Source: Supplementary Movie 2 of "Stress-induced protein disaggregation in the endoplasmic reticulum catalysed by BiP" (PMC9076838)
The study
The authors ask how the endoplasmic reticulum (ER) of living mammalian cells handles proteins that tend to misfold and aggregate. They use a reporter with no natural role in the cell: a HaloTag protein destabilised by mutation and targeted to the ER (HT-aggr). They follow its folding, aggregation and degradation with and without ER stress.

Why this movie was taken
It belongs to a set measuring reporter turnover. CHO-K1 (hamster ovary) cells stably expressing the K73T variant of HT-aggr in the ER were plated at low density, labelled with the red HaloTag ligand TMR (0.25 µM, 6 h), washed and given fresh medium, without an ER stressor. Red marks only reporter labelled during the pulse; reporter made later is unlabelled. Companion movies show the non-destabilised HaloTag and cells given tunicamycin. Single red-channel panel, 10× objective, automated incubator microscope; one image every 4 h, clock from 0 to 1 d 8 h. Field 0.88 x 0.65 mm; scale bar 200 µm.

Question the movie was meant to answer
How does the red signal per cell, and over the growing cell population, behave over time in unstressed cells?

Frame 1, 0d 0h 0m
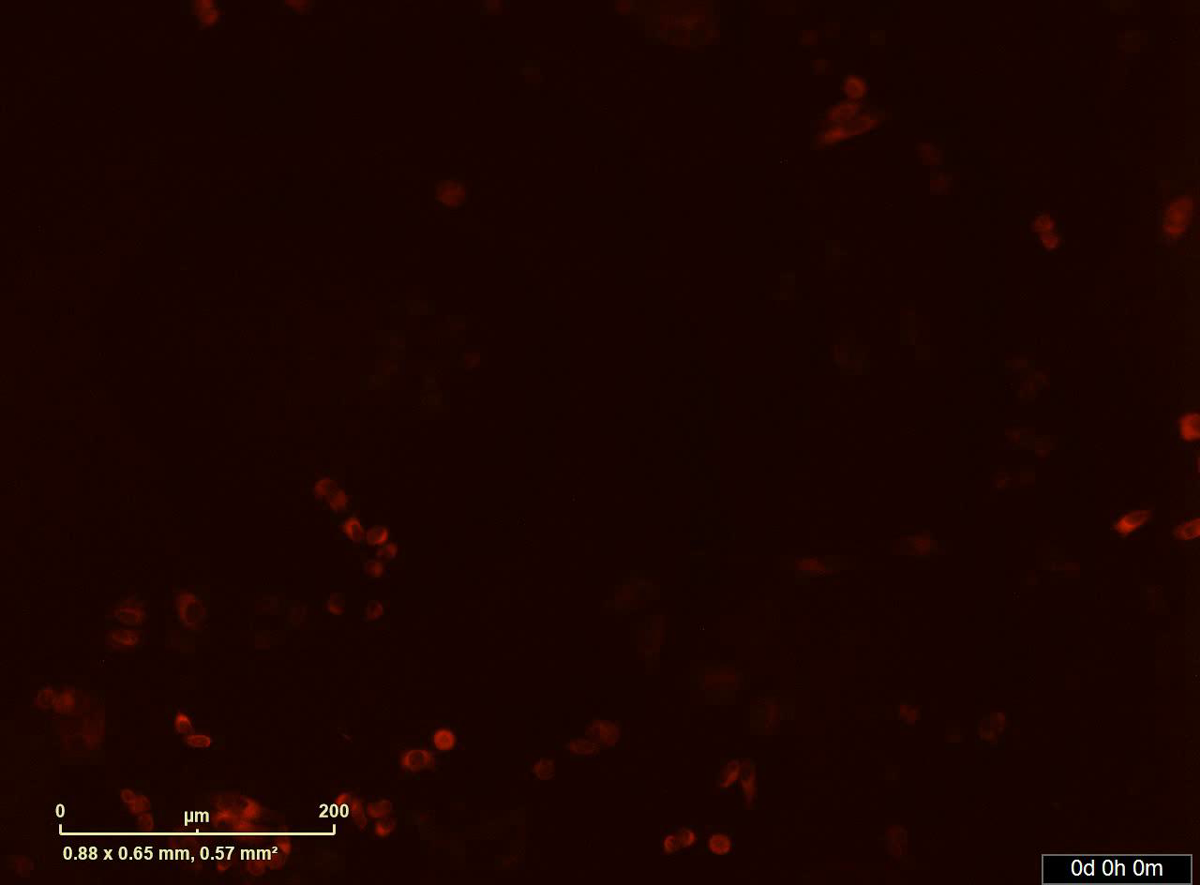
These CHO cells carry a cohort of ER reporter tagged at the start of the clock, whose fate can now be followed. Each cell translates HT-aggr K73T into the ER, where chaperones help the weakened fold. HaloTag must fold well enough to form its active site before it can bind TMR covalently, so the pulse mainly marks molecules that reached that state. In other work, misfolded ER proteins are retrotranslocated to proteasomes (ERAD), while some aggregates go to lysosomes by ER-phagy. By design, new reporter stays dark after washout, although HaloTag ligand can linger in cells after several washes and tag new protein (PMC7255903). If washout is clean, division dilutes signal per cell but conserves the population total, while degradation lowers both; a rising total would mean the label is not a closed pool.

At this moment the cohort is loaded and sits in the ER: in the close-up, several cells show TMR as a ring or crescent around a dark nucleus, with no distinct bright inclusions, though 10× could miss small aggregates. Cells differ widely in brightness, probably from unequal expression, although focus and cell rounding contribute. They are sparse, with room to grow; many are compact and round, perhaps still spreading after plating, and some sit in pairs that may be sisters. Unlabelled cells would be invisible here.

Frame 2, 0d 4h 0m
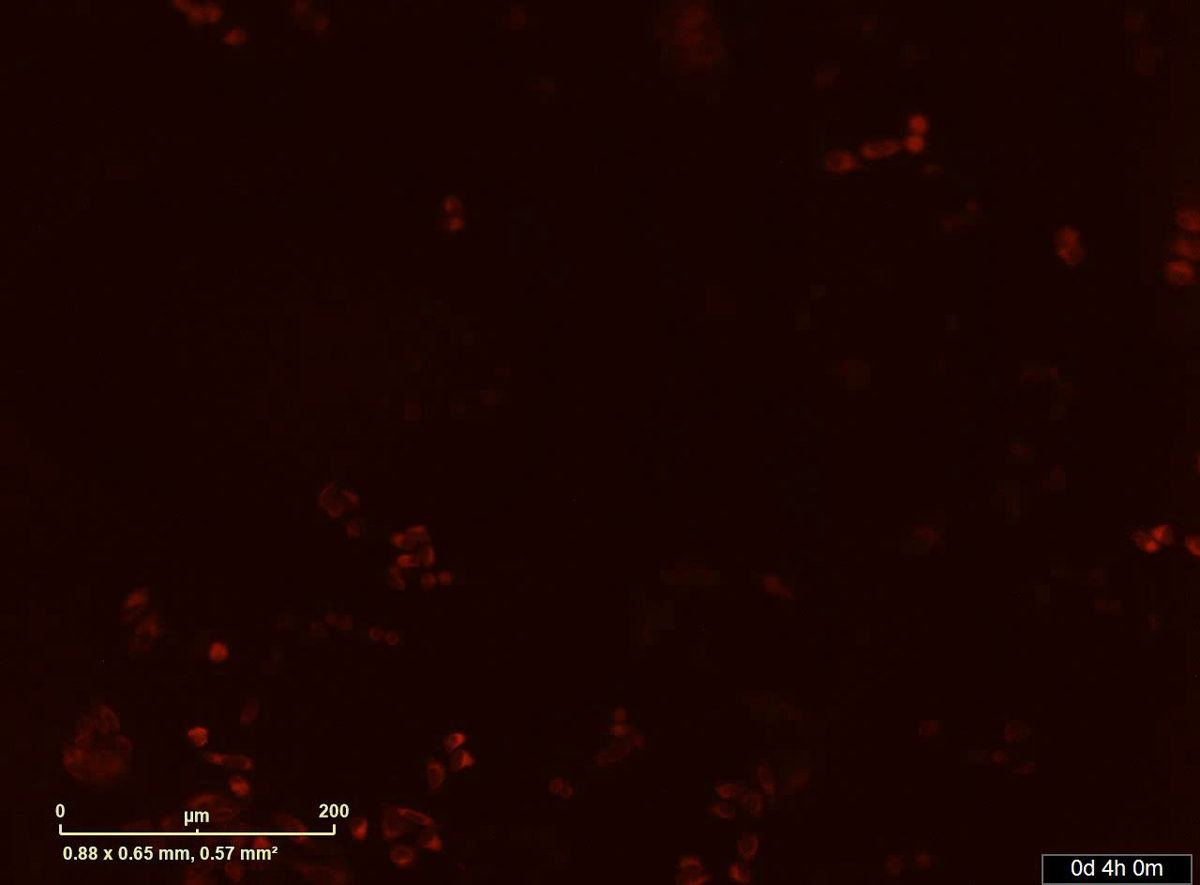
The CHO cells are cycling and already splitting the tagged cohort between daughters. Where an isolated body sat in the upper part of the field, two smaller touching cells now sit; their mother probably divided, unless two overlapping sisters looked like one cell. The bright round cell and its neighbour near the lower close-up cluster have become three cells, so the round one was probably in mitosis. This revises my earlier guess: some round cells were dividing rather than still spreading. Another cell, previously showing a perinuclear ring, has probably rounded for mitosis, looking brighter because its ER is packed into a thicker body. The four-hour gap hides the divisions themselves.

Both daughters remain labelled, as expected if ER and reporter are partitioned together. Division halves the amount per cell but barely changes its concentration; later growth dilutes it. The isolated pair together carries about as much TMR as the body before it, and TMR per labelled area across the field has hardly changed, so nothing yet points to substantial degradation. Reporter still follows the ER around dark nuclei in several cells, without clear inclusions.

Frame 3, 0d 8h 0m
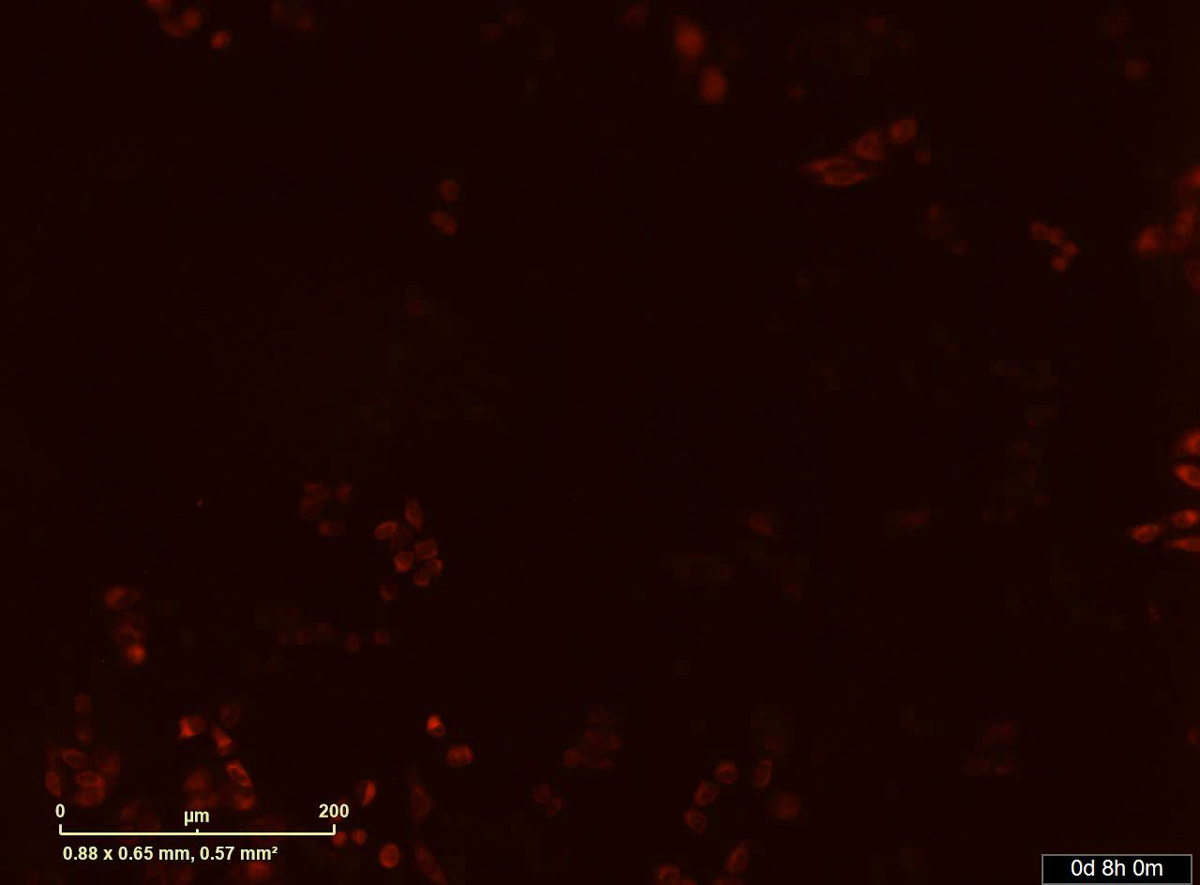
The CHO cells keep dividing, and the tagged reporter passes into the new cells. On the right, a compact touching pair has become a chain of four smaller labelled cells, most simply explained if both sisters divided within the same four hours. Sisters often stay roughly in step, although overlapping cells may have been hidden earlier. In the isolated family the daughters have separated, and the lower one is now two-lobed, probably a fresh pair, while its sister is still single: three cells, slightly out of step.

Other cells are returning to interphase shape. The two round, touching cells at the end of a short row have probably reattached and flattened, since that row now holds spread cells with TMR around dark nuclei. They look dimmer, but the summed TMR of the row has not fallen, so the same reporter is spread through thinner bodies rather than lost. The labelled cells back at the right edge were already there at 0 h and were hidden by a small shift of the view, so they are not migrants.

The TMR total has not fallen at 8 h, which argues against rapid clearance, though slow degradation remains possible. No clear inclusions are resolved. The suspected mitotic cell cannot be traced confidently, so its division remains unconfirmed.

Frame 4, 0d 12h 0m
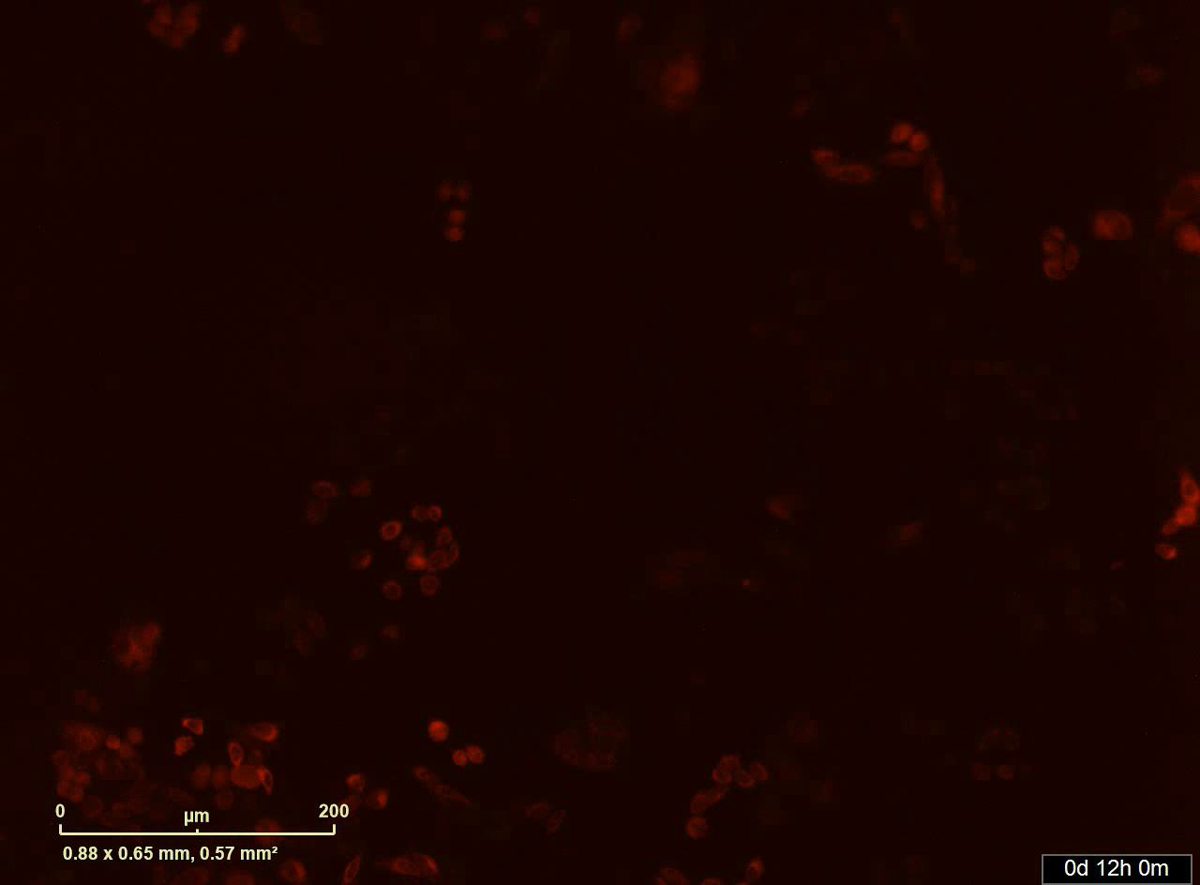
The CHO cells are in another round of division, sharing the label among more cells. In the isolated family the upper daughter has now become two touching cells, making four, one interval after its sister probably divided. If the family's first division fell before 4 h, these cycles took at most 12 h, fast for CHO cells; an overlapping start would relax that. In a pair near the bottom, one cell has become two touching cells while its partner is round and bright, probably in mitosis.

The chain of four has drawn into a compact group of broader cells with TMR around dark nuclei, consistent with reattachment and growth after division. An elongated labelled cell now extends from the upper row, probably migrating.

Sharing alone should keep a closed family's TMR constant, yet the isolated family shows about 1.8 times its starting signal, with no labelled cell joining it. Residual ligand tagging newly made reporter could do this; non-linear display or focus could contribute. Degradation therefore cannot be read from brightness alone: any loss may be masked. No convincing inclusions are resolved.

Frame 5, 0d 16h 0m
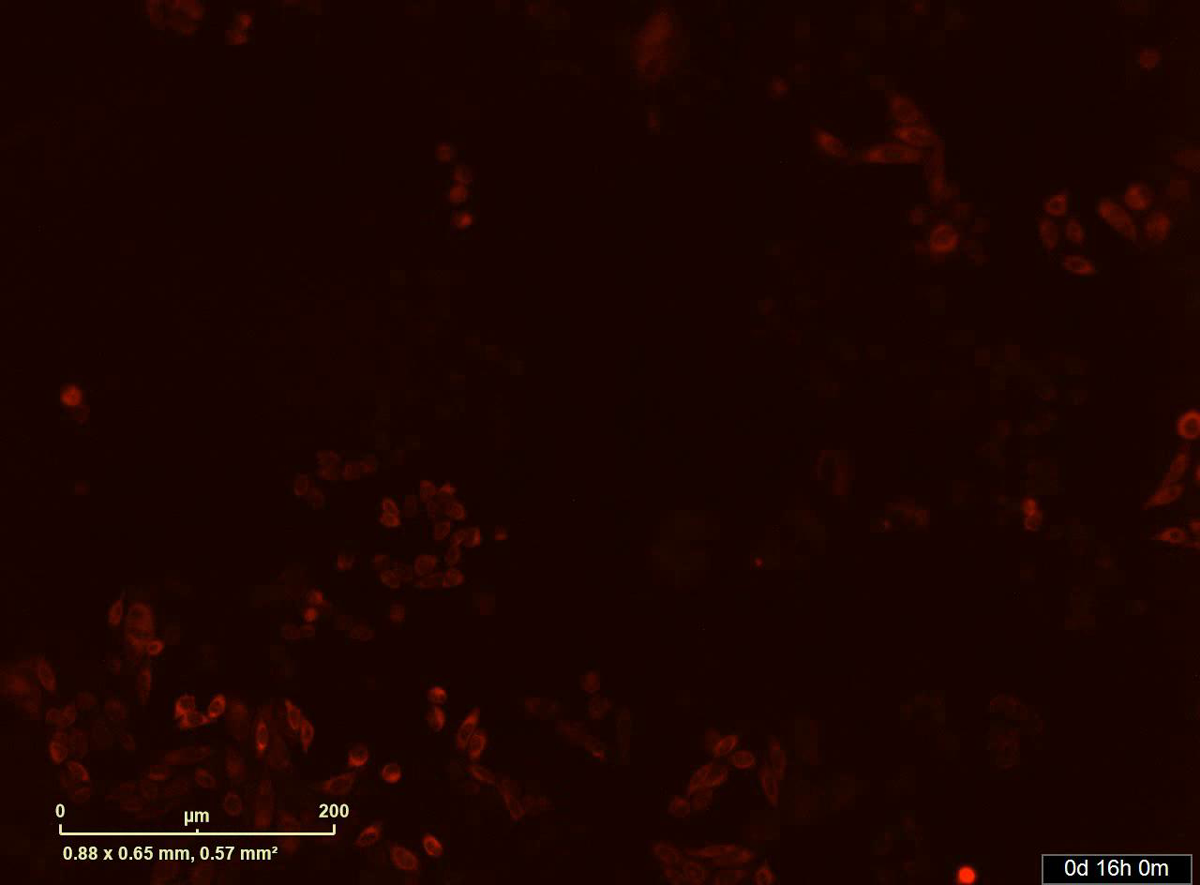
The CHO cells are mostly spreading and separating after the last divisions, while some divide again. The round cell near the bottom has been replaced by two touching cells, supporting the earlier mitosis call, and its neighbouring pair has probably become the elongated cells beside it. The compact four on the right have come apart into distinct cells with TMR around dark nuclei, as daughters rebuild adhesions and crawl. The isolated four remain four but have spaced out, as expected early in a new cycle.

A blurred mound on the left has partly resolved into flatter cells, probably a raised clump settling onto the plate, so sharper cells here do not mean more reporter. Two bright round bodies newly seen in open areas could be detached mitotic or dying cells that drifted in.

The central-left cluster has more cells and more total TMR, at nearly unchanged brightness per labelled area. The isolated family also gained signal without dividing. Growth is therefore adding visible label rather than only thinning it, which fits continued tagging by residual ligand better than a fixed cohort, although dim or blurred cells coming into view also add to the colony's total. The reporter still follows the ER, without convincing inclusions.

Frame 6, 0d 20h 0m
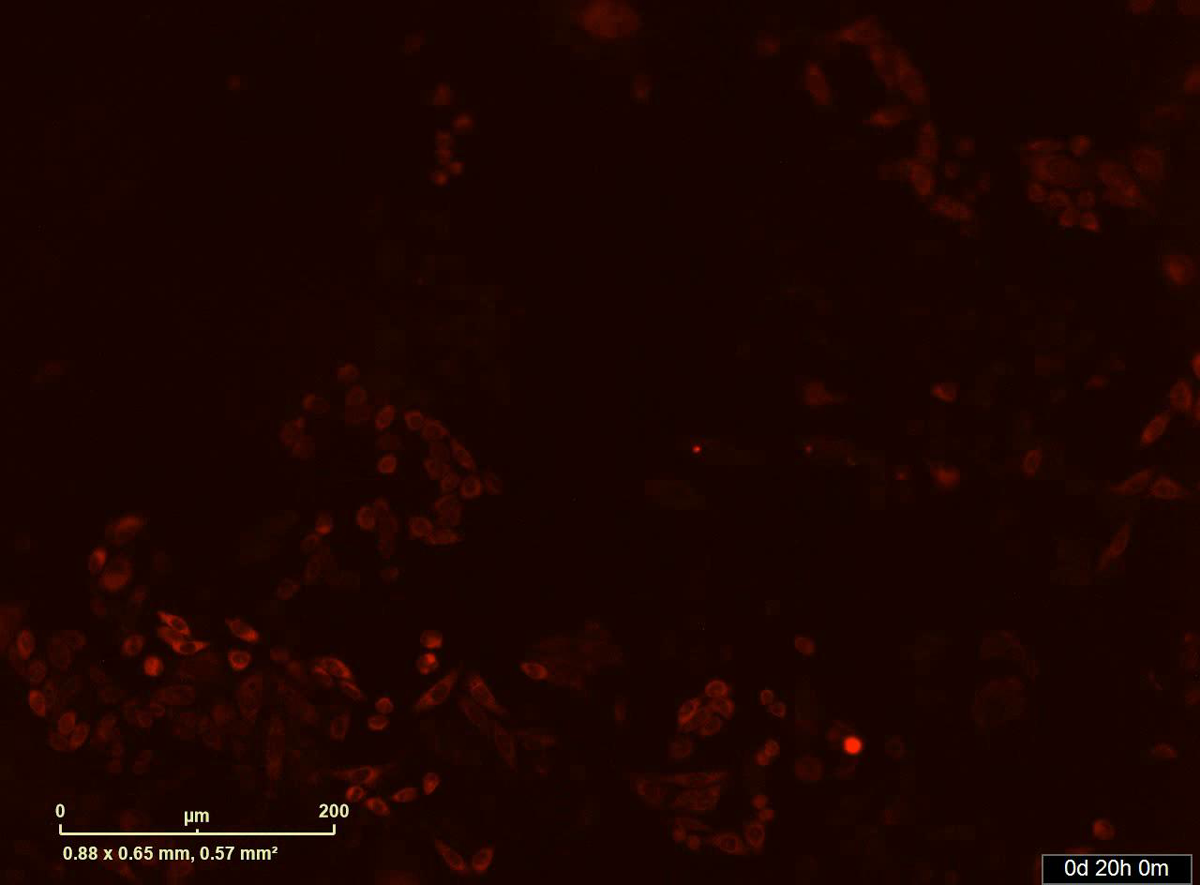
The CHO cells are in another wave of division. The lower two of the isolated four have each become two, giving six, while the upper two have not divided. The lower branch also seemed to divide first last time, so its cycle was about 8–16 h and the branches are keeping their offset. Near the bottom, two elongated neighbours have probably each become a small touching pair, in step, and a round cell in the close-up has become two.

Other cells are moving: the central-left cluster has loosened into an arc with nuclei outlined by TMR, and the upper row has stretched into a chain. One touching pair has stayed round for both frames, too long for ordinary mitosis, so these cells are perhaps poorly attached. One bright body has vanished and the other has apparently moved about 95 µm, supporting detached cells.

The whole view has shifted, so losses at the top edge are not death. Daughters retain clear TMR: the isolated family's signal per cell is about half the starting body's, where six-way sharing would leave one-sixth. Two specks about 3–4 µm across sit at the ends of faint elongated cells in the open centre-right. They are smaller than cells and could be compacted reporter, lysosomes or debris; the colonies show no such inclusions.

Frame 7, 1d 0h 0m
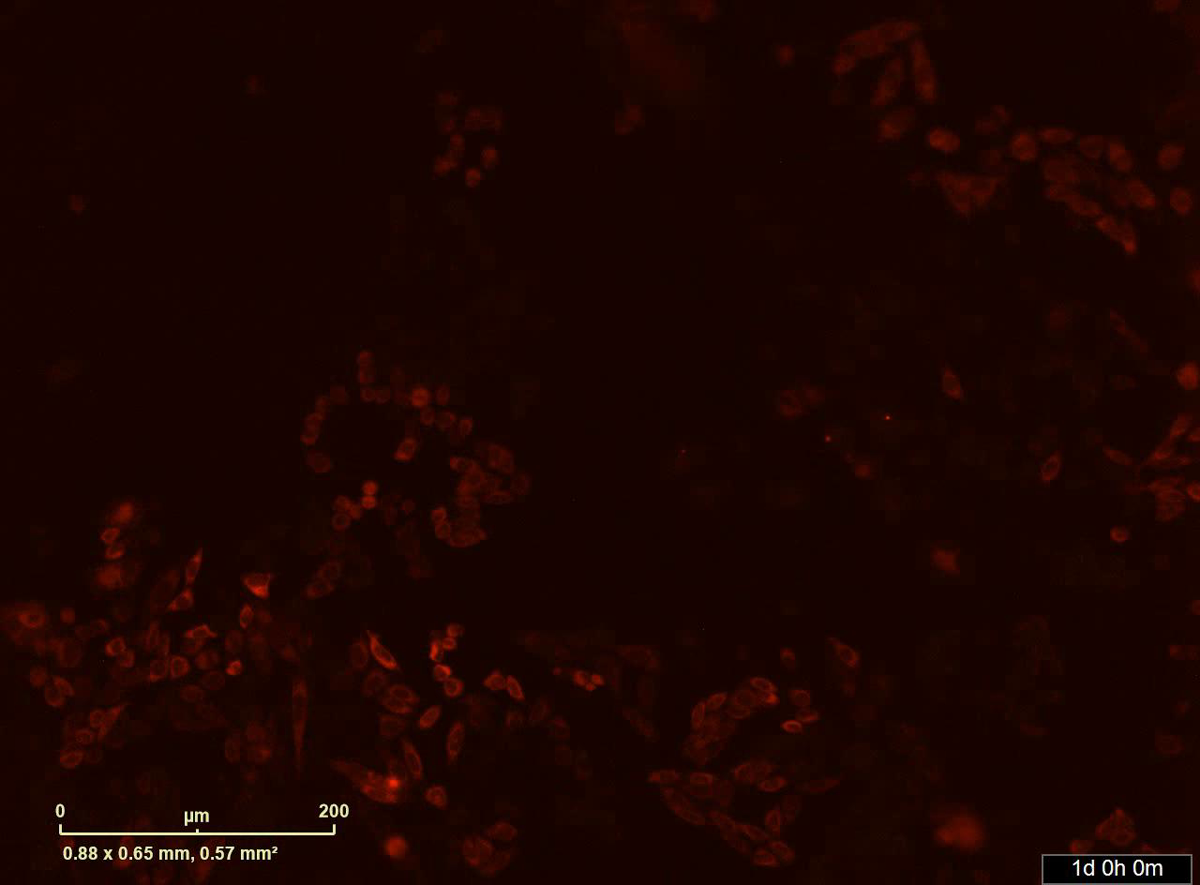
The CHO cells keep multiplying and dispersing, and the TMR is carried by ever more cells. The isolated lineage has gone from six to about eight cells, as expected if the two lagging cells caught up. In the lower centre, a small cluster has become a larger arch of labelled cells. In the close-up, two bright round neighbours have given way to about five small cells; if these are the pair I suspected of attaching poorly, continued division now seems likelier.

A new round touching pair beside the central-left colony has probably just divided, while that colony has opened into a ring as cells crawl outward.

TMR still outlines many nuclei at 24 h, but it cannot all be assumed to be the original cohort. The isolated family's summed signal is about 3.7 times its starting value, so each of eight cells keeps roughly half of the first body's signal instead of one-eighth. An overlapping start cannot explain a rising family total; residual ligand tagging new reporter could, and display non-linearity may add to it. One bright spot over a spread cell could be a rounded cell or debris; it is too isolated, and too close to cell size, to call an inclusion.

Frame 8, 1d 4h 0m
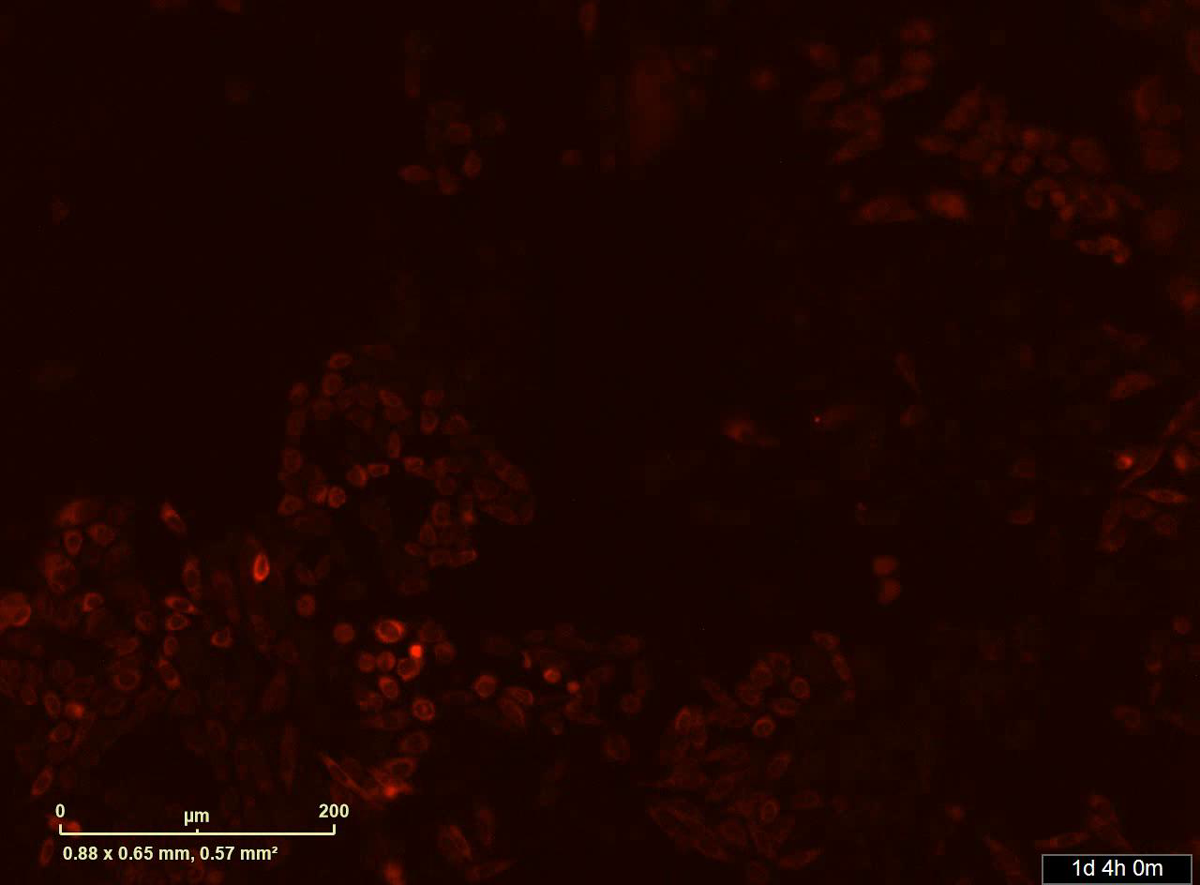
The CHO cells are mostly in a spreading phase, rebuilding flat interphase bodies after the last divisions. The isolated lineage has opened into broader, dimmer cells that no longer separate cleanly enough to count. Its TMR per area has fallen by about a quarter but its summed signal by only a few per cent, so most of this dimming is spreading. The round touching pair beside the central-left colony has probably reattached as two cells with visible nuclei, supporting recent division, and cells now partly fill that colony's ring.

Elsewhere, proliferation probably continues: a lone cell in the open centre-right has apparently been replaced by a round touching pair, though it could have drifted in.

One narrow cell in the close-up stands out. It is probably the triangular cell, already bright four hours ago; it is now more elongated, with average TMR up by about a third over a similar area. Thickening could contribute, but continued tagging or a different cell is possible. A new, very bright compact body has appeared among the small cells lower in the colony, rounded, dying or drifted in. TMR still rings many nuclei at 28 h. The bright spot beside a spread cell persists in place, making drifting debris less likely, but its identity is unresolved.

